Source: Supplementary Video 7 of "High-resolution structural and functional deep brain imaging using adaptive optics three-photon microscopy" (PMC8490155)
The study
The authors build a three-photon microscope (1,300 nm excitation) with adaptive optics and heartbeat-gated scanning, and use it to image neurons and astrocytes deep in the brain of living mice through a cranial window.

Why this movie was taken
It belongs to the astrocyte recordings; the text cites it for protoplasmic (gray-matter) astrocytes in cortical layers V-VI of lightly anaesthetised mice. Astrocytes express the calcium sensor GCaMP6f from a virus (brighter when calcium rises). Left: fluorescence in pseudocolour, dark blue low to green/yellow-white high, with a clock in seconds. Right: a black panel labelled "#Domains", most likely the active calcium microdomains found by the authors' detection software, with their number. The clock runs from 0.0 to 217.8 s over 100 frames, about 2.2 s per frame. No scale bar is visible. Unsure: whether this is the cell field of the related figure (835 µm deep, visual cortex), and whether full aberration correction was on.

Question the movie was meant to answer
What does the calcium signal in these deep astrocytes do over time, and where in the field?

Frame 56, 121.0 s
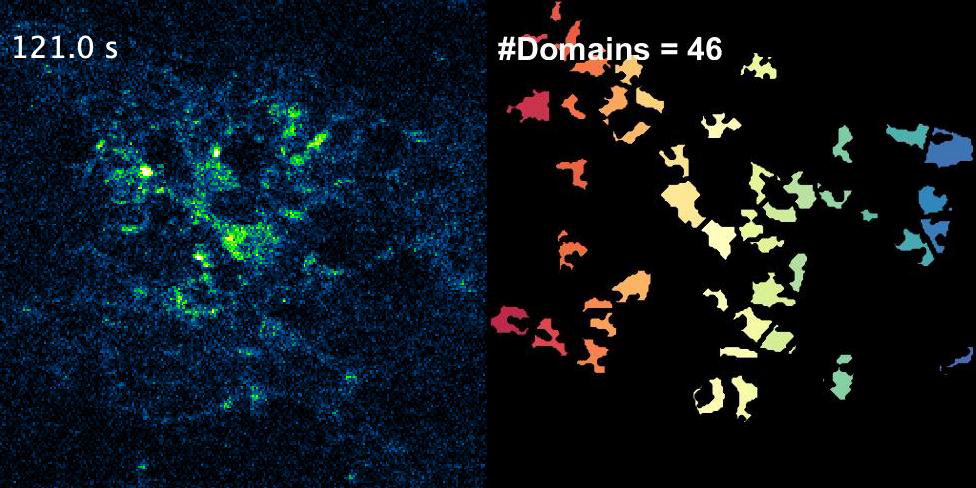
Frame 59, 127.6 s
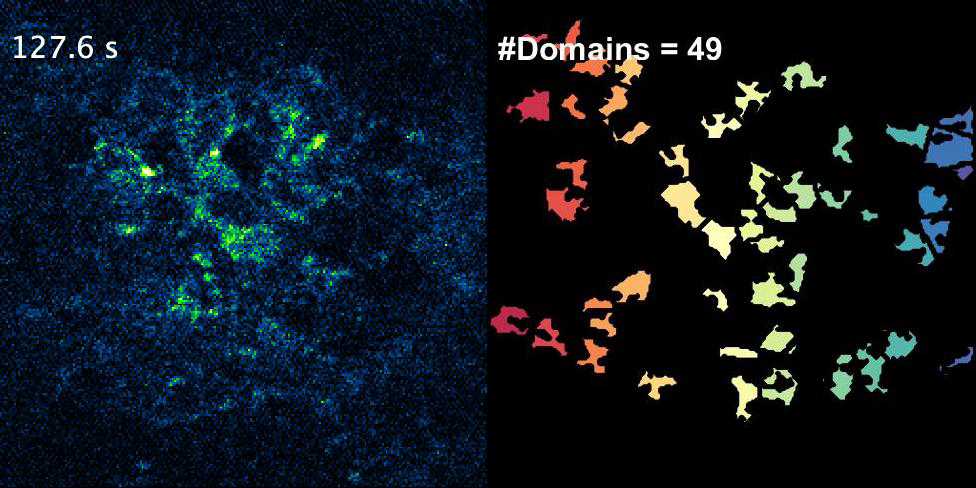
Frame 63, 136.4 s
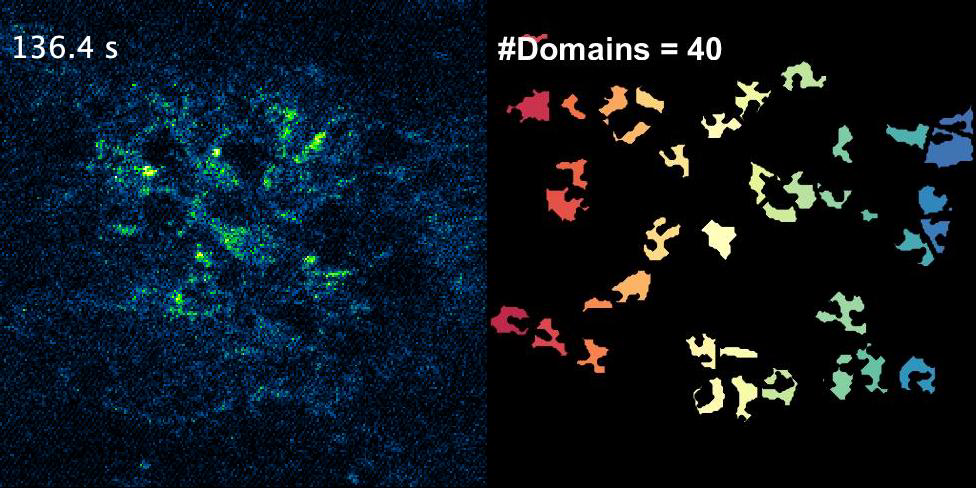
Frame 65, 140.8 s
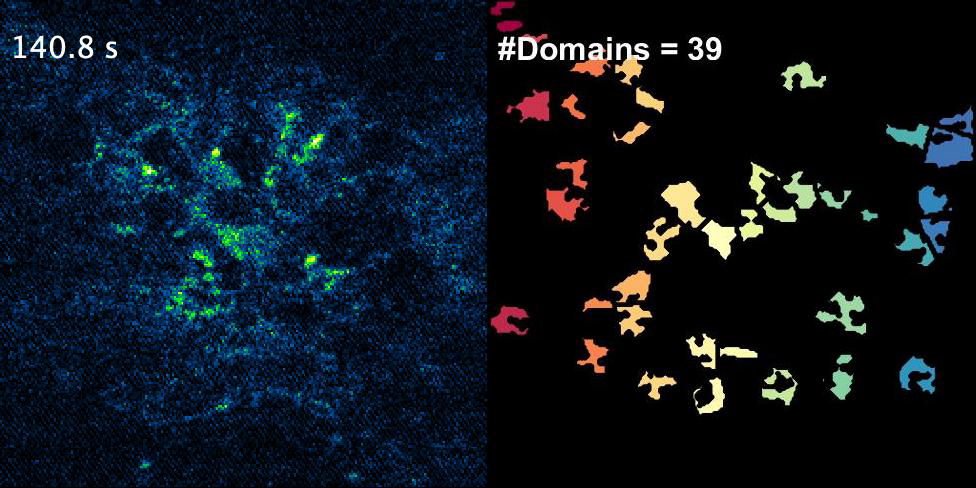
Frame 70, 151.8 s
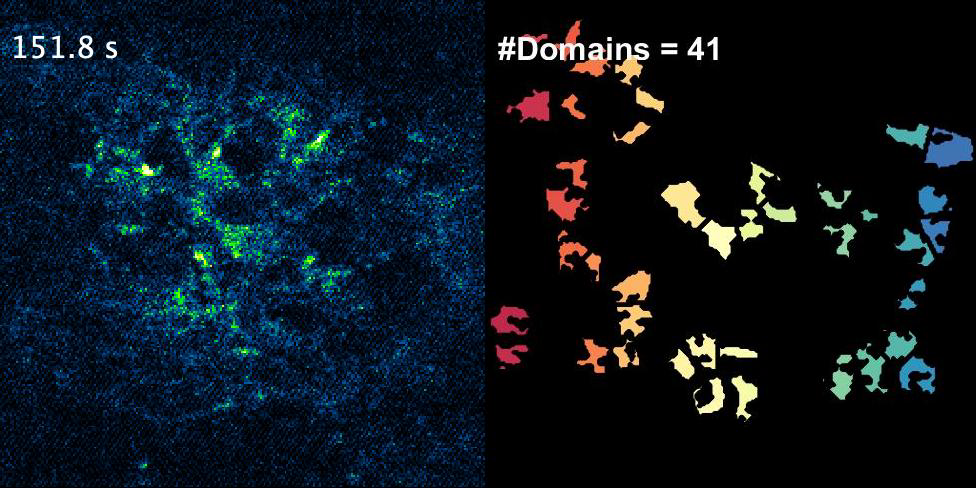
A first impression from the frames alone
Repeated somatic calcium transients in one astrocyte, against a background of mostly local events. Seen: the third soma brightens near 112 s, 163-165 s, 182.6 s and more weakly around 209-211 s, at intervals of roughly 50, 20 and 28 s, after more than 100 s without a clear somatic transient. A bordering process takes part, flaring before the soma in the 182.6 s event but rising with it at 112 s. Inference: this cell may have crossed from subthreshold microdomains into a repetitive regime, with stores refilling while IP3 stays raised. Four events cannot establish a true oscillation.

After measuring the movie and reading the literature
One deep astrocyte brightens four times, late
In a 3.6-minute recording deep in mouse cortex, one astrocyte cell body stays quiet for 110 s and then brightens four times, with one neighbouring process rising 1-2 s earlier in three of the four events; it is real sensor activity of a familiar kind, too brief to call a rhythm.

What cannot be tested comes first: this movie has one plane, 2.2 s frames, and no power, arousal or IP3R2 control, so the cause of these events is inference. The idea that calcium generally spreads inward to this soma was tested and did not hold across events.

The observation itself stands. One of three cell bodies in this field is flat for 110 s, then brightens four times, at about 112, 163, 183 and 209-211 s. The fourth is weak and fails a strict peak rule. Bright dots, background and a dark nucleus-like area stay flat and drift is below a pixel, so this is not motion, focus or gain. Fold changes from pseudocolour are approximate.

A process just below the soma rises in all four events. It leads by about 1-2.4 s, resolvable above noise in three of four and unresolved in the last. At 112 s, which the reader called simultaneous, a branch further out starts 5-6 s before the soma. Yet the surroundings as a whole lead only in that event: 21 of 24 responding tiles, against 8 leading and 10 trailing in the second and 16 and 14 in the third. So one chosen process tends to lead; a wave converging on the soma is seen once. That process may belong to another cell.

Timing does not show an oscillator. Random events give intervals this even 19% of the time, and a silence this long first about 6%, a test picked after seeing the data. Store refilling and raised IP3 are not visible here. The second soma also rises repeatedly, on its own schedule. Activity climbs over the whole field, so light-driven activation or arousal may contribute. Of three other astrocyte movies, one shows clear repeated somatic rises.

The paper shows part of this: the field is that of Fig. 3c and Supplementary Fig. 9b, and the plotted trace of microdomain 3 is this process, with the same peaks by eye. The text does not discuss the soma's recurrence or the order. The tables conflict on this movie's rate and power.

The nearest paper opened reports process-to-soma order and somatic oscillation in awake mice; others report a recruitment threshold under anaesthesia, spontaneous somatic spikes and random intervals. What remains is one example in layer 6. Longer and faster recordings at several powers would be the next test.

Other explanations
1) Random spiking with a recovery time, no change of regime: fits the interval statistics and PMC2917103, about 20 s recovery in cultured astrocytes against a shortest interval of 19.8 s. About 0.5 as an account of timing; overlaps the main explanation.
2) Imaging-light activation. For: field-wide climb during imaging, authors' warning. Against: soma 1 declines. No power control; listed surface power is 14 or 24 mW depending on which table row applies. About 0.2 as contributor.
3) Lightening anaesthesia or arousal: isoflurane suppresses global astrocyte events, which return on waking. No record. About 0.2 as contributor.
4) P1 is another cell's process or end-foot, or both receive a shared input: not excluded; the mixed tile timing favours it somewhat. About 0.3.
5) Drift, focus, gain or bleaching: <0.03.

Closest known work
Nearest: PMC10278990 (opened), mouse somatosensory cortex, GCaMP6f: calcium appears in distal processes, reaches the soma a median 4.7 s later and oscillates there. Same: order and recurrence. Different: locomotion-driven, awake, not deep layer.
PMC11649242 (opened): anaesthetised cortex; soma recruited above about 23% of the arbor; IP3R2 needed. Different: sensory-evoked; arbor fraction not measurable here.
PMC11089000 (opened): conditional inward spread in awake hippocampus; some events fade before the soma; suppressed by isoflurane.
PMC387267 (opened): spontaneous somatic spikes in anaesthetised rat superficial cortex, 0.12/min in active cells; here 4 in 3.6 min in one selected cell.
PMC2917103 (opened): random spike intervals in cultured astrocytes.
PMC2424136 (not opened): layer 1 versus 2/3 astrocytes.
Left as new: one example in layer 6 under light isoflurane. One search for deep three-photon astrocyte work returned only the source paper for this.

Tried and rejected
Rejected as causes: drift, repeated frames, background flicker, brightening of inert-looking dots. Rejected: synchrony with soma 2 (r=-0.32). Not supported: oscillation; a general process-first order in all events (leading v trailing tiles 21 v 2, 8 v 10, 16 v 14, 0 v 1); a resolved P1 lead in the fourth event. Whole-trace correlation of soma against P1 does not separate zero lag (0.913) from one frame (0.910). Smaller ROIs disagree: the left process box trails the soma at event 3, P3 trails at events 2 and 3, and the mid-branch trails at event 3. Scan of 180 boxes: 4 had three or more strict peaks, 3 of them on soma 3 or P1, 1 elsewhere at top right, so recurrence is not unique to this cell's area. Source figure files were not readable by script, so Fig. 3c was compared by eye.

